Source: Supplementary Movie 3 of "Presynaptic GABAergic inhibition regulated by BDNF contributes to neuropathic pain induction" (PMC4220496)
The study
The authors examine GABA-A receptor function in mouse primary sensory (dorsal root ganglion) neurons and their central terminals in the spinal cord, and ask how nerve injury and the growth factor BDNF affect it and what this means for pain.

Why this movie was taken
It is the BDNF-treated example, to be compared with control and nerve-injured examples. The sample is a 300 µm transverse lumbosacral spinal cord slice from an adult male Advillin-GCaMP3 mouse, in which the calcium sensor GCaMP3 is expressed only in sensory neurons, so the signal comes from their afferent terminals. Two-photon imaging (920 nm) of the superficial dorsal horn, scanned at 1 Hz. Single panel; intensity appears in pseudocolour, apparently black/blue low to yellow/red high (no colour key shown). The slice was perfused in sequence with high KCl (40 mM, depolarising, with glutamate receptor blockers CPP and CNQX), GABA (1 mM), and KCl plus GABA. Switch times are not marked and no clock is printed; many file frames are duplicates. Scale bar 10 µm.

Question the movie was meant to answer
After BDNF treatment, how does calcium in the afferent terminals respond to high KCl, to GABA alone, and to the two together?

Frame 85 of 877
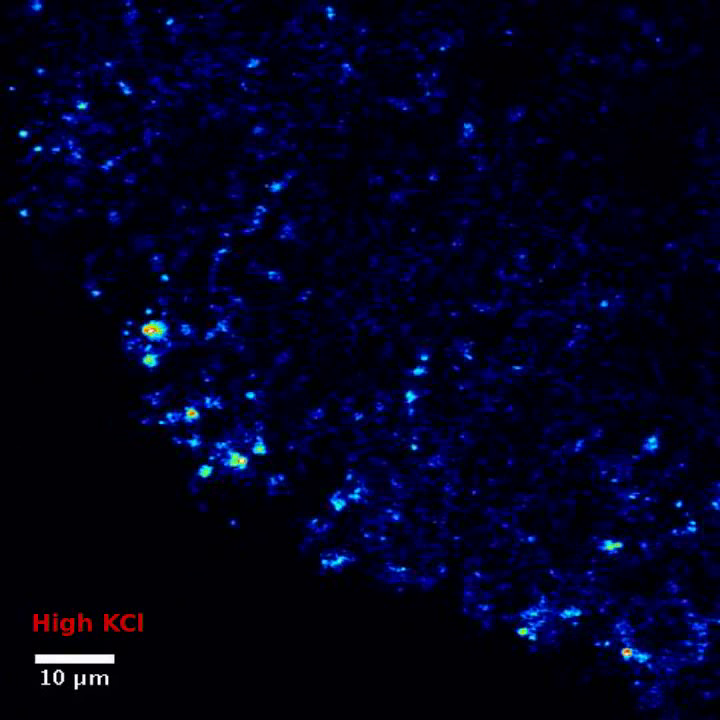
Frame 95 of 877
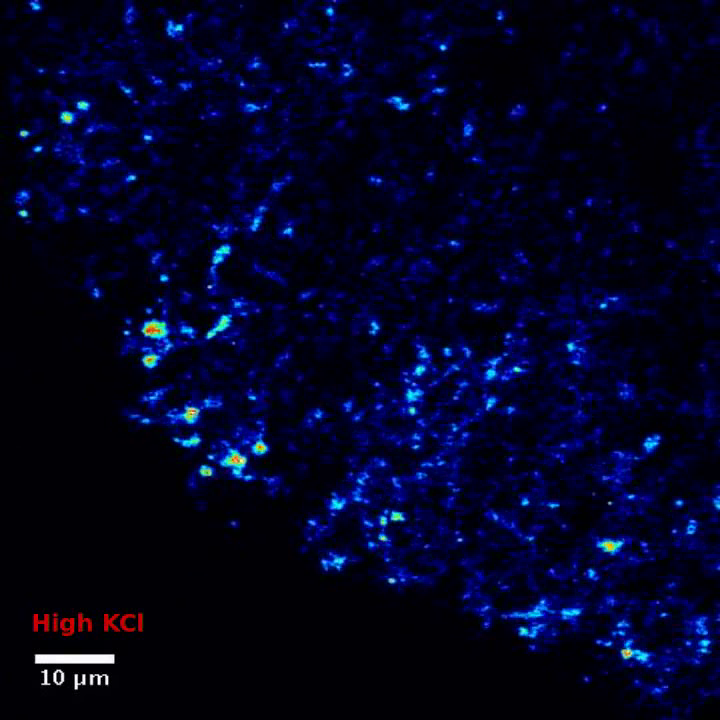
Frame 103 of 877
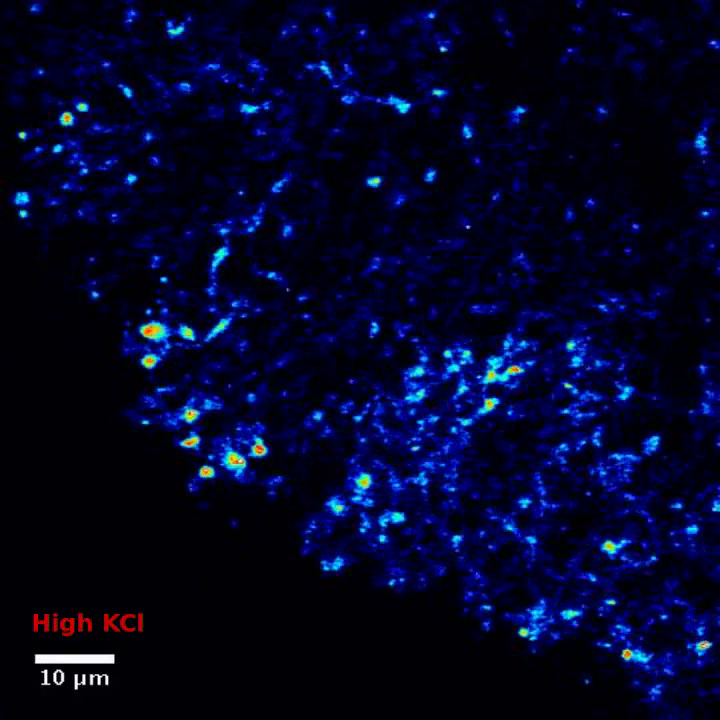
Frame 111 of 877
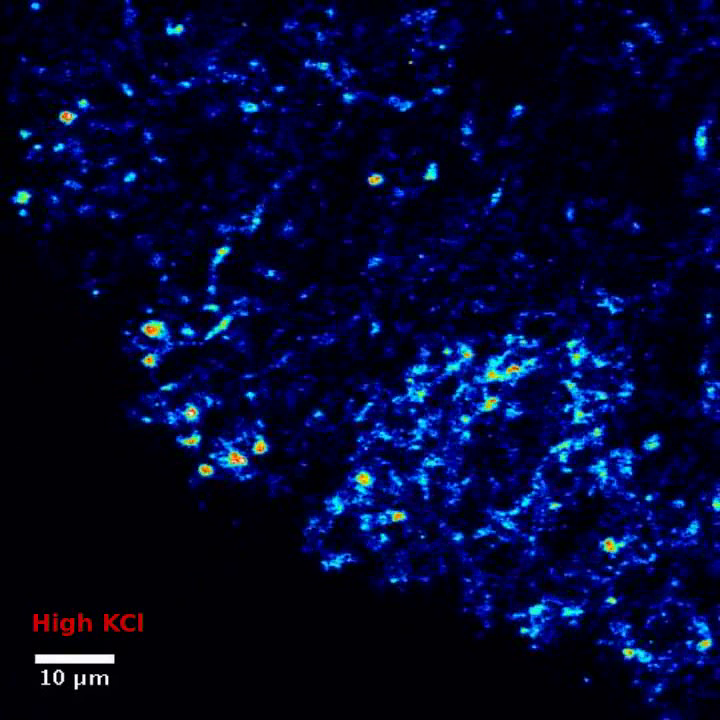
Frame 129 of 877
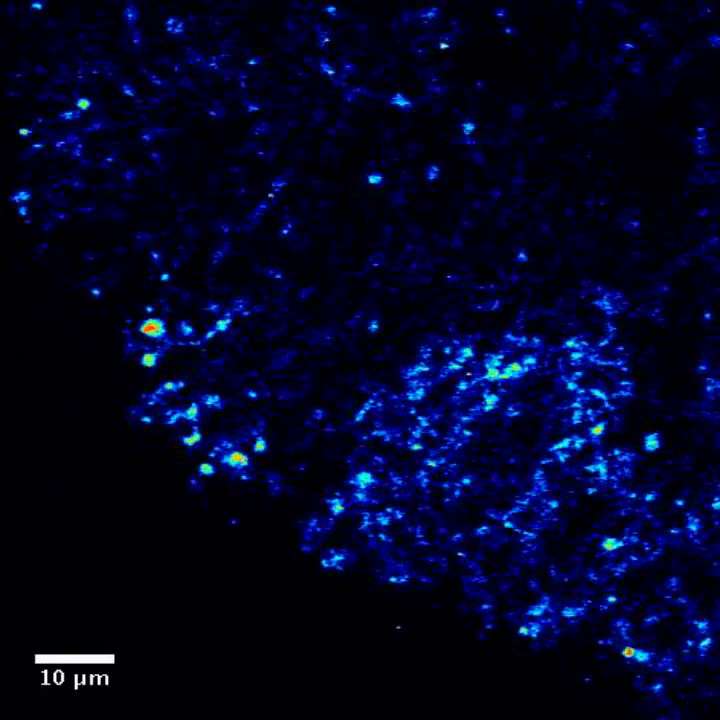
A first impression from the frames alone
The lone flashing bouton fires in pairs or short runs, with a lengthening interval after KCl plus GABA. The recorded events fall at 177/195, 277/291 and 603/625, then 751, 761, 775 and 791 after the second challenge, with a long gap between 291 and 603. The last four are separated by 10, 14 and 16 frames, as if a rhythm slowed and stopped as depolarisation decayed. It also leads the population, rising at 57-59 just before the first KCl label and at 673 before the leading plexus row emerges (about 687). The 673 event occurs with the GABA label on. Inference: this may be intermittent pacemaking in a depolarised or unusually excitable terminal that GABA does not silence, possibly ectopic or antidromic firing. Few events make any rhythm tentative.

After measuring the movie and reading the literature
One nerve ending flashes alone, in spaced pairs
In one BDNF-treated mouse spinal cord slice, a single roughly 2-micrometre sensory ending repeatedly flashed with calcium by itself, often in pairs about 14 to 22 seconds apart and partly long after the potassium was washed off; the cause was not tested.

The cause of these flashes is untested, and the case is one bouton in one slice. No channel block, electrical record or second BDNF movie is available.

What is seen is firm. A sensory ending about 2 µm wide, at the edge of the dorsal horn, flashes by itself. Its signal jumps 8–20 baseline standard deviations within one kept frame and decays over a few seconds. Nine isolated flashes occur, at 177, 195, 277, 291, 603, 625, 673, 775 and 791. Averaging the movie on them lights one spot, with no neighbour, axon or motion signature. A field-wide detector in quiet periods found seven events, all on this bouton, though it missed 277 and so is not fully sensitive. Noise, splice and drift do not explain it.

The timing claim needs correction. Frame 751 is on a falling limb. Flashes after KCl plus GABA begin near 745, 759, 775 and 791, steady at 14–16 s rather than lengthening, although the first two are small. Six earlier events form three pairs, 18, 14 and 22 s apart. The six short intervals look regular (CV 0.18), but were chosen after the fact. The bouton is silent from 291 to 603, so it is not a continuous pacemaker.

It responds early to potassium but is not first. In the first challenge it ignites at 57–59, ahead of about 99% of responding points; in the second it is sustained only from the 5th percentile, after a single flash at 673. The field was already brightening before the first label.

Nothing can be said about GABA. The 673 event falls under GABA plus KCl; GABA alone contains none, with about one expected.

In the control slice a larger ending flashes twice, 10 s apart, late in its second challenge. The injured slice has one doubtful flash. Isolated flashes are thus not unique to BDNF; repeated flashing in a quiet baseline appears in none of the other two movies.

The best reading, about 50%, is an excitable or injured ending near threshold. Against it stand the absent partner, variable amplitude and late pairs. Store-released calcium is the main rival; local-circuit backfiring is less likely because nothing else lights.

The paper scores peak responses in 5-µm regions and its plotted traces show no such flashes. Spontaneous afferent firing and single-bouton transients are both published. This is a mildly interesting new example of a known kind, and supports no claim about BDNF.

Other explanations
1. Store-released (ryanodine) single-bouton transients, about 28%. For: confined to one varicosity, no partner, variable size; known in hippocampal boutons under blockers that prevent recurrent activity. Against: about 0.7 per min here against 0.01–0.05 per ROI per min there; the early KCl response suggests voltage dependence, though refilling after KCl could give this spacing. Untested.
2. Local-circuit drive (GABAergic afferent depolarisation, dorsal root reflex), about 10%. For: CPP and CNQX were only in the high-KCl solution; afferent backfiring is published. Against: that activity goes with synchronous population bursts, and nothing else lights here. Local neurons were not recorded. Untested.
3. Damaged, leaking ending, about 10%. For: it lies at the tissue edge. Against: full return to baseline and a second KCl response. It overlaps with the best explanation if injury made the ending excitable.
4. Imaging artefact (motion, splice, compression, hot pixel), under 2%. Against: multi-frame decay, about 45–70 px half-maximum area, no dipole, no field change; no step at 301/303 or 601/603 in this movie.

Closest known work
NEAREST OPENED: PMC9539274 (in part): afferent backfiring recorded electrically in mouse cord, tied to dorsal horn population bursts. Same: spontaneous activity of central afferents. Differs: synchronous, electrical, inflammation. Left as new: calcium flashes of one solitary afferent varicosity, loosely paired; one example only.
PMC10842353 (in part): store-derived spontaneous transients in single hippocampal boutons, about 90% silent. Same look; different neuron, lower rate.
PMC12206439 (opening read): advillin-Cre afferents, neonatal slices; states that afferent terminals are spontaneously active. No bouton imaging in the part read.
PMC5105942 (in part): simulation and dynamic clamp; repetitive spiking needs a shifted GABA reversal plus raised excitability. A lead, not a bouton observation.
PMC3441427 (abstract only): model of ectopic firing in injured axons. PMC2565671 (abstract only): optical recording of afferent excitation, evoked.

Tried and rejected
- Lengthening rhythm after KCl+GABA: rejected; 751 is a decay point, true onsets about 14–16 frames apart.
- GABA fails to silence it: untestable; zero events in GABA alone, 0.9 expected.
- Bouton leads everything: rejected; early, but not first in either challenge.
- Co-active axon or partner: none by event-triggered average.
- Hidden splice at 300-frame boundaries: no step in the main movie. The other movies have single-frame differences at 601 (z 6.8 and 4.1) without a lasting step, so a join there is not fully excluded.
- First looser detectors were swamped by drift of bright boutons and drug labels; replaced by the stricter one, which misses 277.
- Odd/even duplicates could not be tested because only every second file frame was kept.
- Frame 1 is brighter across the field (frame-difference z 24.5), unexplained, not counted.

